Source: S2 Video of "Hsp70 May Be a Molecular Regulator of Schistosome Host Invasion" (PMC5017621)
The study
The authors add chemicals to free-swimming cercariae, the larval stage of the parasitic worm Schistosoma mansoni that infects humans through the skin, and film their behaviour. They ask whether the heat shock protein Hsp70 has a part in it. A cercaria has a head and a tail.

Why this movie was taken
It compares a solvent control with two host-type stimuli and a drug. Four labelled panels: top left, 0.5% DMSO (control); top right, human skin lipid (finger swipe); bottom left, 0.1% linoleic acid; bottom right, 250 µM PES, a compound that binds Hsp70 and blocks its interaction with client proteins. Plain light microscopy, no fluorescent marker, 40× view, filmed at 60 frames per second. Focus is on the bottom of the culture well; animals higher in the water are out of focus or not seen. The matching figure used about 1,000 cercariae in 1 mL per well. Title cards and a printed clock give time after treatment: the first card reads 00h10m, the last frame 02h00m (the caption says about 10 min and 1 h). These are separate clips, not one continuous recording. No scale bar.

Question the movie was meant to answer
How do the position, movement and form of the cercariae compare between the four treatments and between time points?

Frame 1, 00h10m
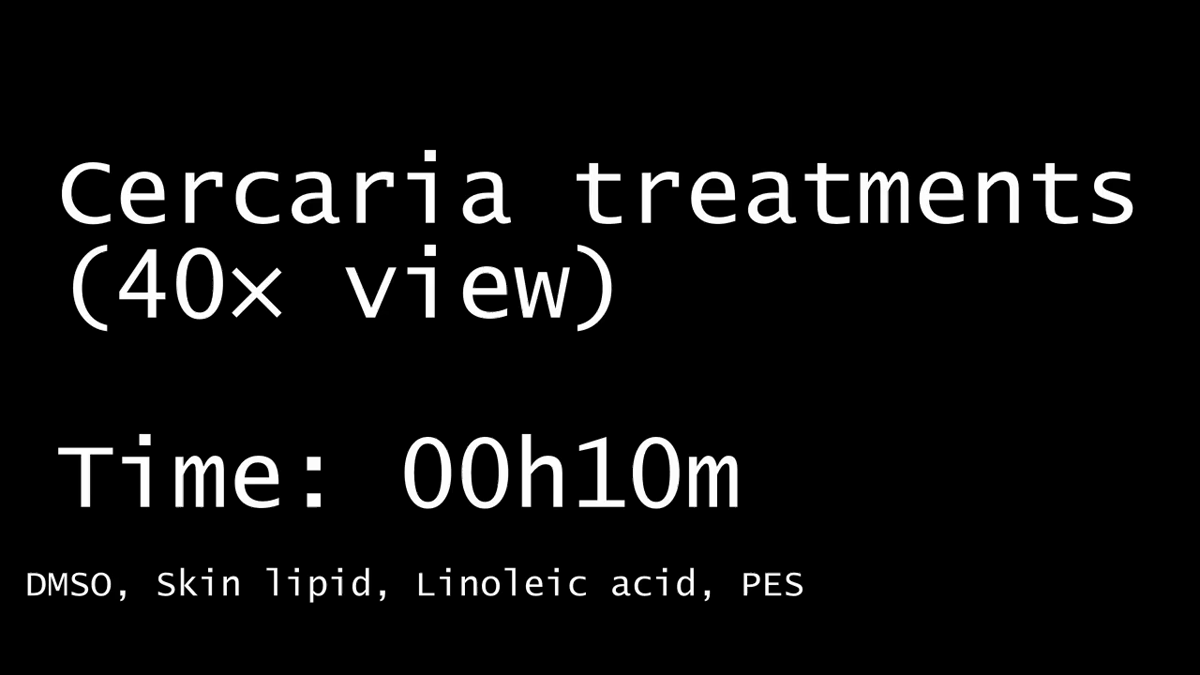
A schistosome cercaria is a non-feeding larva living on stored glycogen, with about a day to find skin. Its muscular head carries suckers and acetabular glands loaded with proteases; its forked tail is a disposable motor. In other work, undisturbed cercariae alternate bursts of tail-first swimming with passive sinking, which keeps many of them up in the water. Skin lipids, especially unsaturated fatty acids such as linoleic acid, switch them to invasion: they attach and creep with the suckers, empty the glands, shed the tail and remodel the surface into that of a schistosomulum.

The experiment asks whether Hsp70, a chaperone that folds and holds client proteins, takes part in that switch. DMSO controls for solvent, skin lipid and linoleic acid supply host cues, and PES disturbs Hsp70–client binding. If PES animals behave like lipid-treated ones, Hsp70 may help control the response, though toxicity or off-target effects could also change movement. Because focus is on the well bottom, the number of larvae in view partly reports how many have left the water column.

No cercaria is visible yet: this card only announces the four treatments at 10 minutes, so their state cannot be judged.

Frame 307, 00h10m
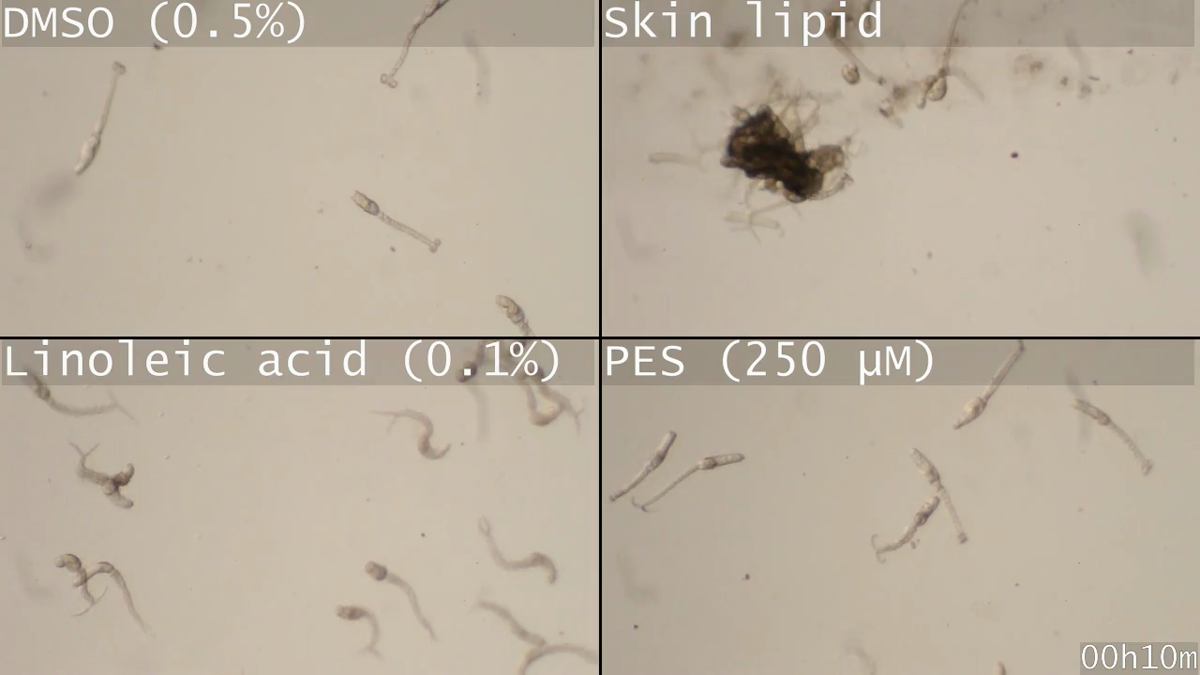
At ten minutes the cercariae already differ in position and posture between treatments, and those clearly visible still carry their tails, so if invasion has begun it is at an early step. In DMSO only a few larvae lie in focus, with straight tails and faint neighbours above them, as expected if many remain in the water column.

In skin lipid, larvae crowd around a dark clump, probably lipid or skin debris, with tails projecting outward. That fits heads attaching to a host-like source, though simple entanglement is possible. Linoleic acid was added to the water itself, probably partly as oily droplets because it dissolves poorly, and here it gives no single focus: more larvae are near the bottom, many with bodies and tails strongly bent, suggesting vigorous muscle contraction or irritation.

PES larvae are also more numerous than in DMSO, but several have long, cylindrical heads and fairly straight tails. Head extension comes from circular muscle and is half of the creeping cycle, so they may be crawling. Resting control cercariae also lengthen the head now and then in other work (PMC9495596), so one still view cannot separate crawling, rest and impaired swimming.

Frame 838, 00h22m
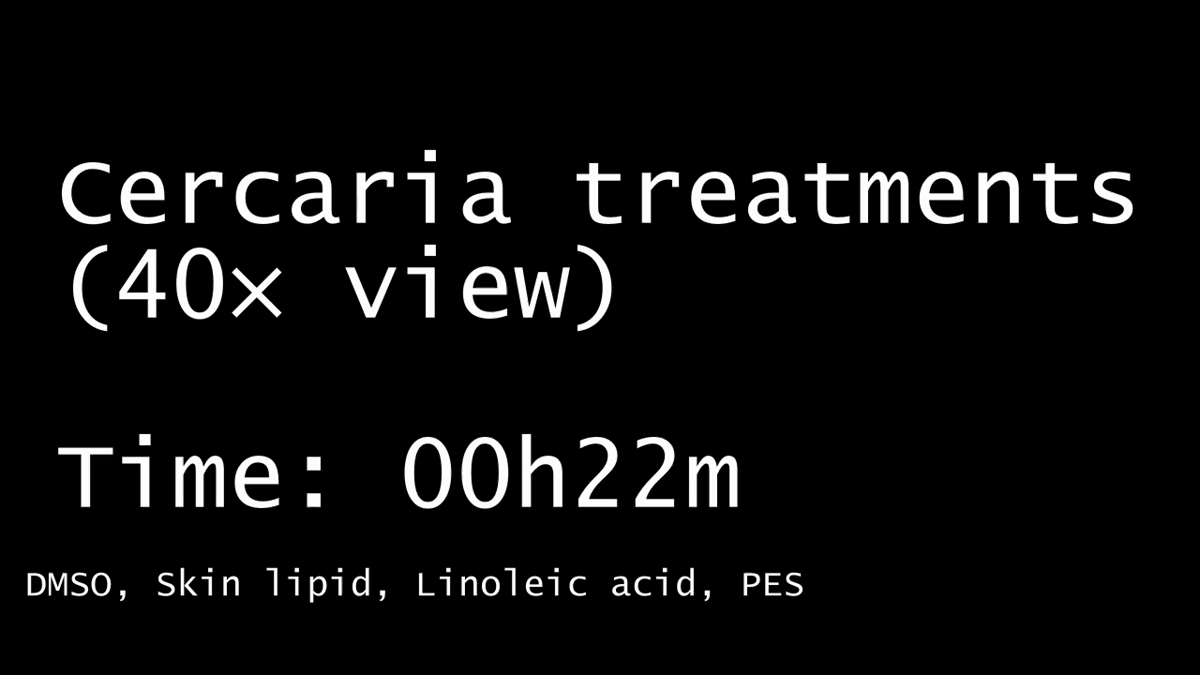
At ten minutes PES cercariae still swim: several that had been lying on the bottom lift off during this clip. A touching pair leaves about five seconds in, two more go about three seconds later, and all blur as their tails bend and beat in the water. The drug has therefore not yet abolished tail-driven swimming, and few larvae are held to the bottom.

The PES larvae that stay down creep in place. One shortens its head to a rolled knob and re-extends it every three to four seconds, as alternating longitudinal and circular muscle contraction would produce, and it gains little ground, so its sucker grip may be weak. The same cycle, every two to three seconds, runs in a skin-lipid larva lying near the clump. Repeated head cycling is therefore shared by PES and a host cue in this movie, which supports creeping-like activity. No focused DMSO larva does this; they hold position and posture while blurred neighbours shift above them, as in the passive phase of normal behaviour.

Skin-lipid larvae at the clump swing their tails while staying anchored, by attachment or entanglement. Linoleic acid larvae repeatedly curl and uncurl whole bodies and tails with little directed travel: strong neuromuscular activation, either invasion-related or irritant. No tail loss is evident. The 22-minute card shows no animals.

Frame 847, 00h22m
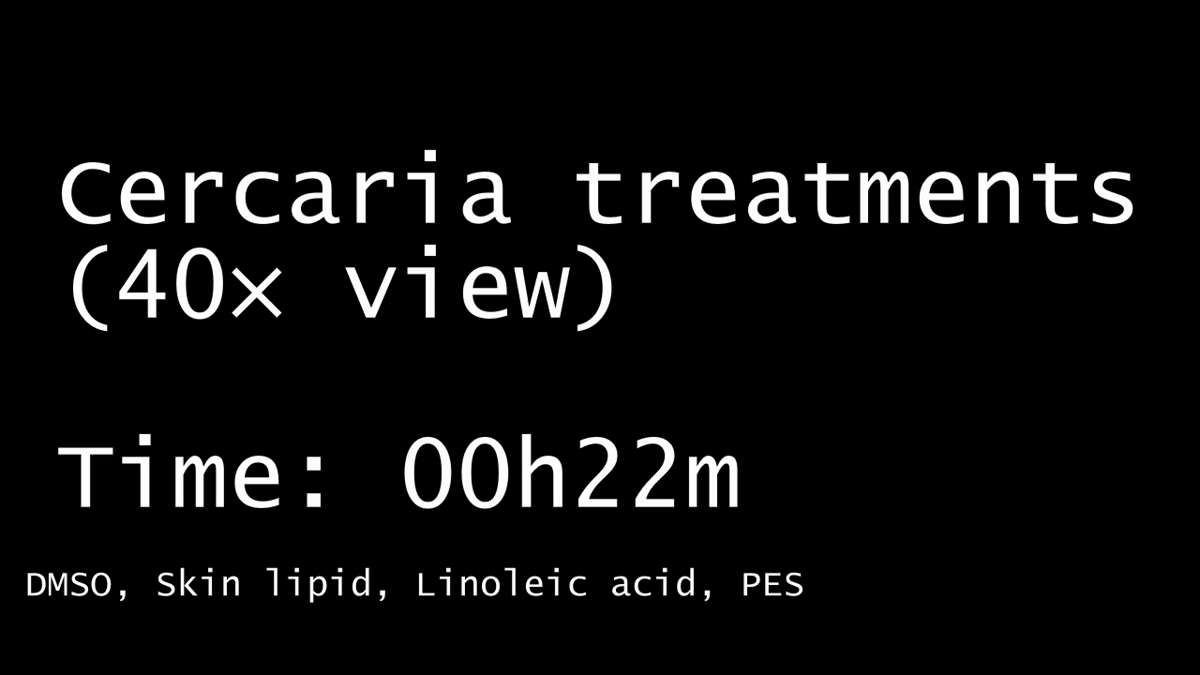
No cercaria is in view, because the 22-minute title card is still showing, so this interval says nothing new about how the larvae responded. The ten-minute readings stand: resting larvae in focus in DMSO, anchored larvae with swinging tails in skin lipid, curling in linoleic acid, head shortening and extension in both PES and skin lipid, and PES larvae that can still lift off the bottom.

The next clip can test those readings. If the PES larvae are entering the creeping programme, lift-offs should become rarer while head cycles persist, and the larvae should gather on the bottom. If the drug is mainly toxic, the cycles should weaken or lose coordination. Because the clips are separate, any difference will compare populations at two times and will not follow the same animals.

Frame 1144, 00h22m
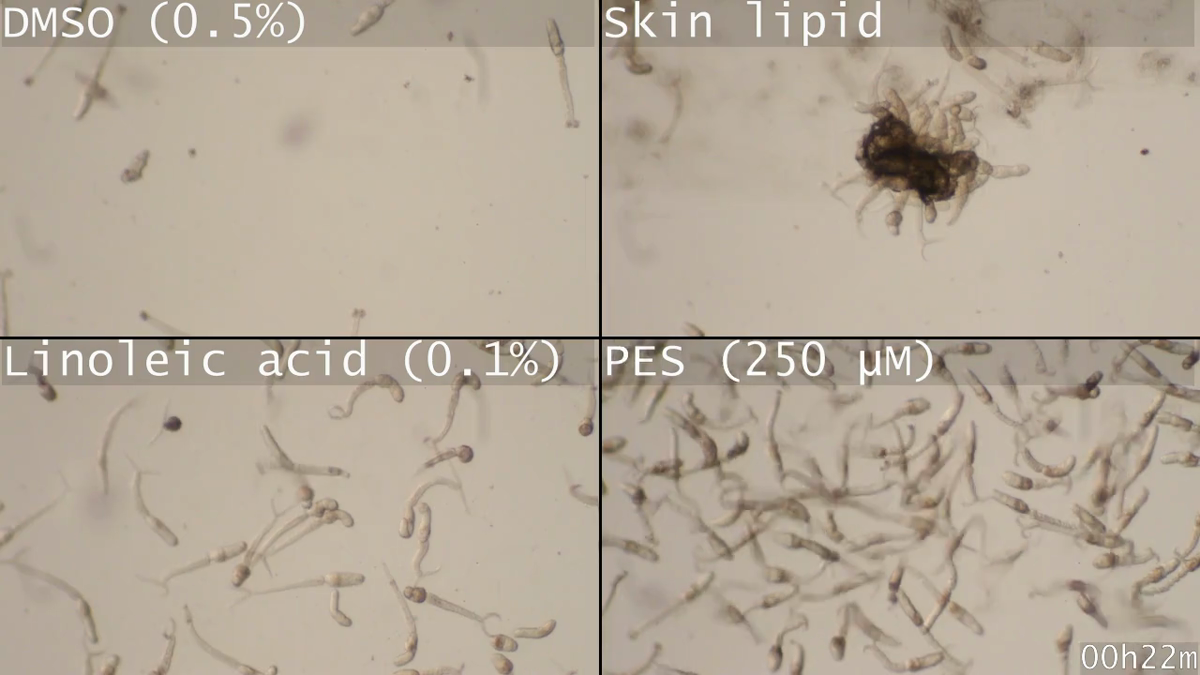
By 22 minutes, PES-treated cercariae crowd the well bottom far more densely than larvae in the other treatments, while only a few DMSO larvae lie in focus. Since PES larvae could still lift off at ten minutes, they now probably swim upward less, return sooner, or gather. A switch to bottom creeping, drug-impaired swimming or local clustering could each cause this; in a low-magnification film from the same study PES larvae collect into one patch of the well, so a single field can greatly overstate how many are down. Many retain tails, with heads ranging from short to elongated. One view cannot show whether the head cycles persist.

Linoleic acid larvae are intermediate in number, many still bent. A few short bodies show no clear tail, so shedding may have begun, although foreshortening could hide tails: one DMSO larva also looks short and tailless here.

In skin lipid, larvae remain concentrated on the clump, with few on the open bottom, consistent with a localised cue. However, some rounded, head-like ends now point outward among forked tails, so my earlier picture of heads uniformly anchored inward was too simple; crawling over the clump or entanglement also fits.

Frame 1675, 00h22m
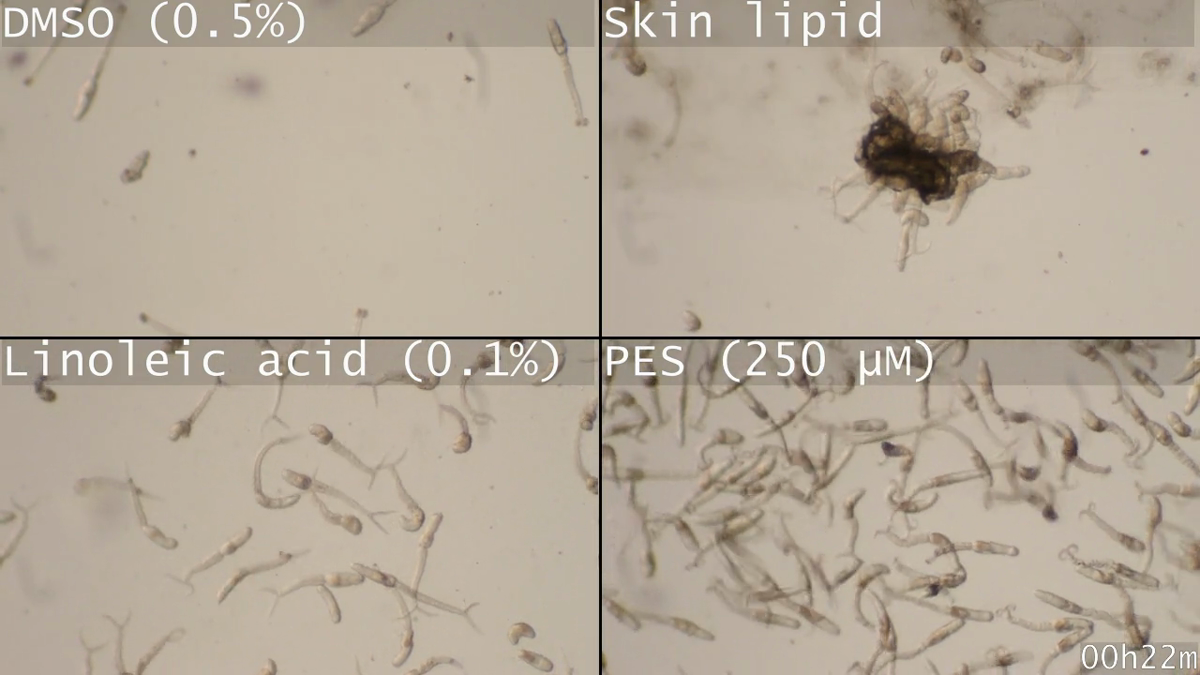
Some linoleic acid larvae have already shed their tails by 22 minutes, and the shed heads are alive. Two short bodies on the open bottom, and a third beside another larva's head, bend, stretch flat and shorten repeatedly through the clip, and no posture shows a tail. Foreshortening cannot explain a tail that stays missing when the body lies flat, and working circular and longitudinal muscle fits a head freed for creeping better than one killed by the lipid. Tailed neighbours keep curling, and one coils almost into a ring. No detachment is caught.

PES-treated cercariae are clearly not paralysed: the crowd rearranges largely within about a second, while heads range from long cylinders to short pears. Most clear larvae keep forked tails, several ringed with transverse folds, probably from longitudinal muscle contraction. They are the most active of the four groups, so this is altered locomotion and not collapse, though directed creeping cannot be confirmed in the crowd.

Focused DMSO larvae barely move, consistent with rest.

In skin lipid, larvae remain at the clump while one projecting beneath it straightens outward. Continued flexing fits attachment with active muscles, but entanglement remains possible.

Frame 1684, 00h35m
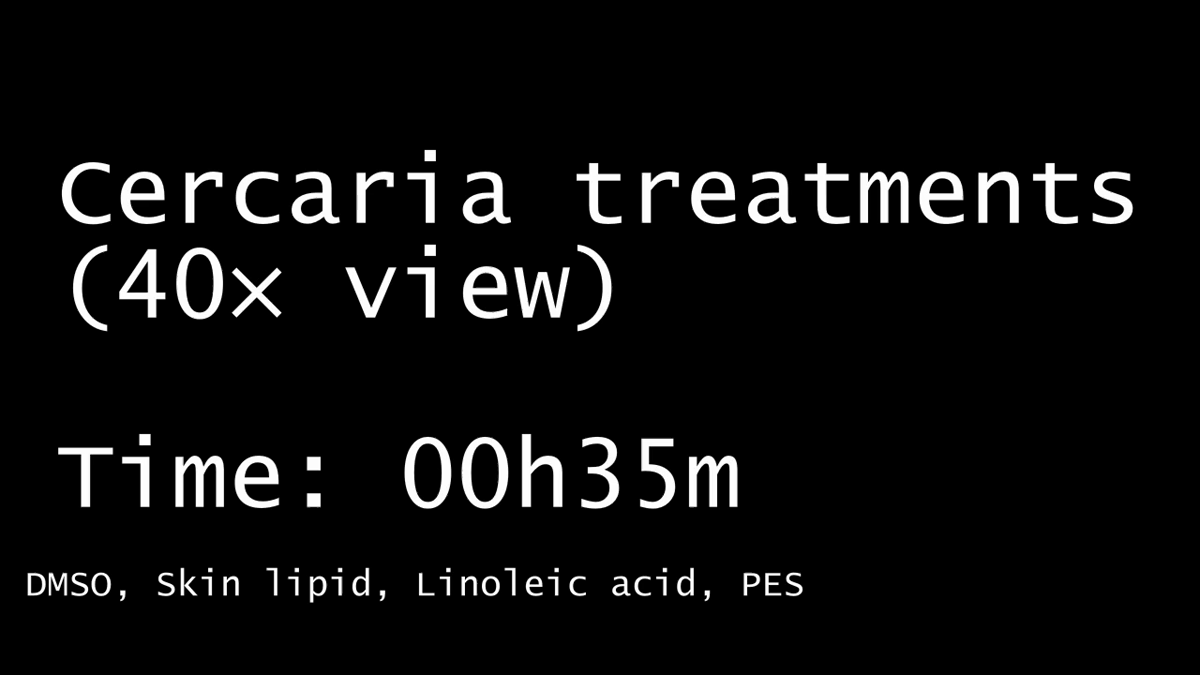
No larva is in view, because the 35-minute title card has replaced the 22-minute clip, so nothing new can be said about how the cercariae changed over these 13 minutes.

The last 22-minute clip adds one detail. In skin lipid, a short body lies on the open bottom away from the clump, and it lengthens to a flat cylinder, bends and contracts to a ball several times. No tail appears in any of these shapes, so a living head that has shed its tail is the likelier reading, although a tail held straight up out of focus cannot be ruled out.

The next clip can extend this. If invasion is progressing, tailless heads and loose tails should both become commoner in skin lipid and linoleic acid, since a detached tail is stronger evidence than a head whose tail is merely hidden. If PES has triggered the same programme, its crowded larvae should begin to shed tails too. If it mainly impairs swimming, they should stay low with tails attached, and if it is toxic, their movements should weaken.

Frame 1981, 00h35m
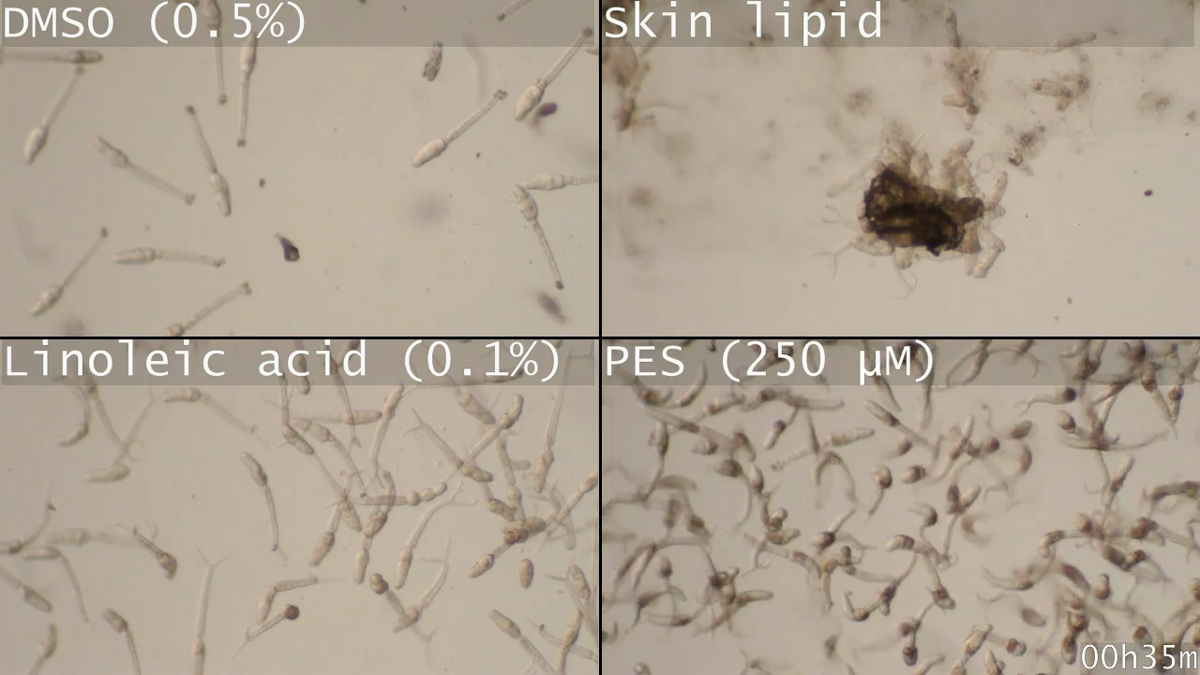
By 35 minutes, PES cercariae remain crowded low in the well, and their heads have diverged further: some are short and rounded, others long cylinders. Their muscles probably still hold very different contraction states, although this single view cannot show whether the head cycles continue. Many heads now have a dense, opaque rear region, which could reflect tissue compacted by contraction, altered gland contents or early damage. Most traceable larvae keep tails, one strongly ringed. A few rounded bodies show none, but no clearly loose tail confirms shedding.

More DMSO larvae now rest on the bottom, straight, with tail forks folded into a compact tip. Settling therefore also occurs without a stimulus, so bottom numbers alone are weak evidence for invasion; posture is more telling.

Many linoleic acid larvae now lie nearly straight with the head stretched and tail forks spread, and fewer are curled than at 22 minutes, so the early contraction has probably eased. A few short oval bodies are possible shed heads. In skin lipid, forked tails again project from the clump, favouring inward-facing heads for those larvae, though not excluding entanglement.

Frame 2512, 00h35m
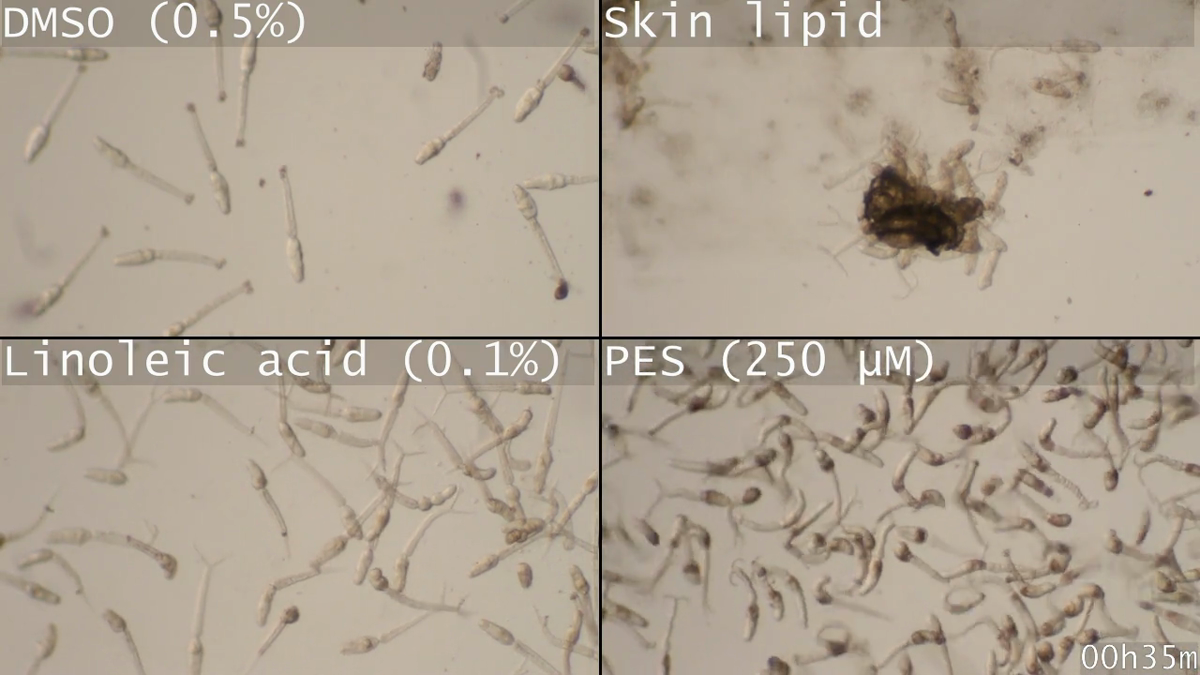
Both lipid groups are slowing by 35 minutes, while PES cercariae are as active as before. The part of the field that changes within a second falls from about 13% to 8% in linoleic acid, although more larvae are present, and from 3.6% to 1.0% in skin lipid, where projecting parts at the clump move only slightly. Linoleic acid larvae flex mainly in the tangled group, while several isolated ones barely move, and one oval body stays tailless throughout, probably a shed head. This could be the quiet that follows creeping and gland release, or fatigue or injury.

In the PES crowd almost every larva changes place or posture within seconds, some fast enough to blur, while heads range from round to elongated and several tails stay ringed by contraction. This argues against paralysis, yet the crowd stays low, so the activity probably produces little effective upward swimming. Most traceable tails remain attached.

One DMSO larva settles during the clip. It first appears as a dark, compact body, then tips over and lies flat, straight and intact. This tempers my earlier reading of opaque PES heads: steep orientation alone can make a larva look dark and tailless, so some need not be damaged or have shed.

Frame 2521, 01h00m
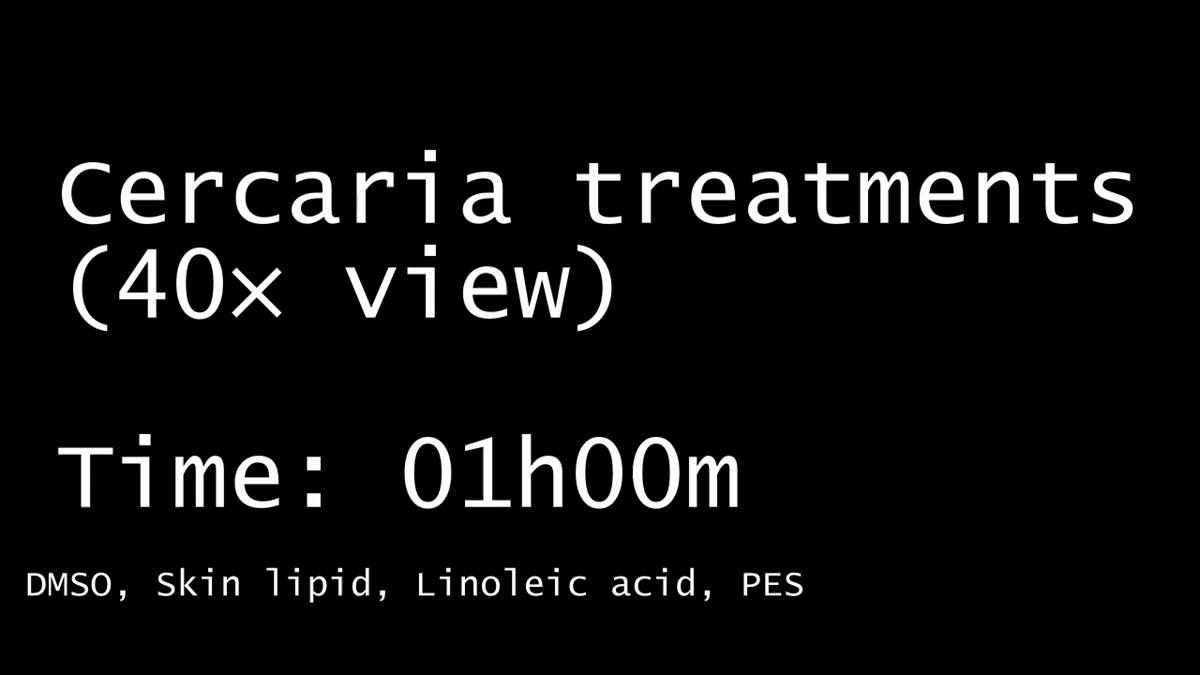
No larva is in view, because the one-hour title card has replaced the 35-minute clip, so how the cercariae behaved over these 25 minutes is unknown.

The last 35-minute view does refine one reading. Several PES larvae lie flat, with a pale, stretched front and a dark zone toward the tail junction, so steep orientation cannot explain all the opacity. Circular muscle probably thins the front while the rear stays compact; altered gland contents or early tissue damage remain possible. In DMSO, flat larvae look paler and more uniform.

The one-hour clip can help separate these causes. If the dark zone comes from contraction, it should shift or fade as heads change shape. If it comes from damage, it should persist or spread while movement weakens. Loose tails beside tailless heads would be the clearest sign that any treatment has carried larvae further into invasion.

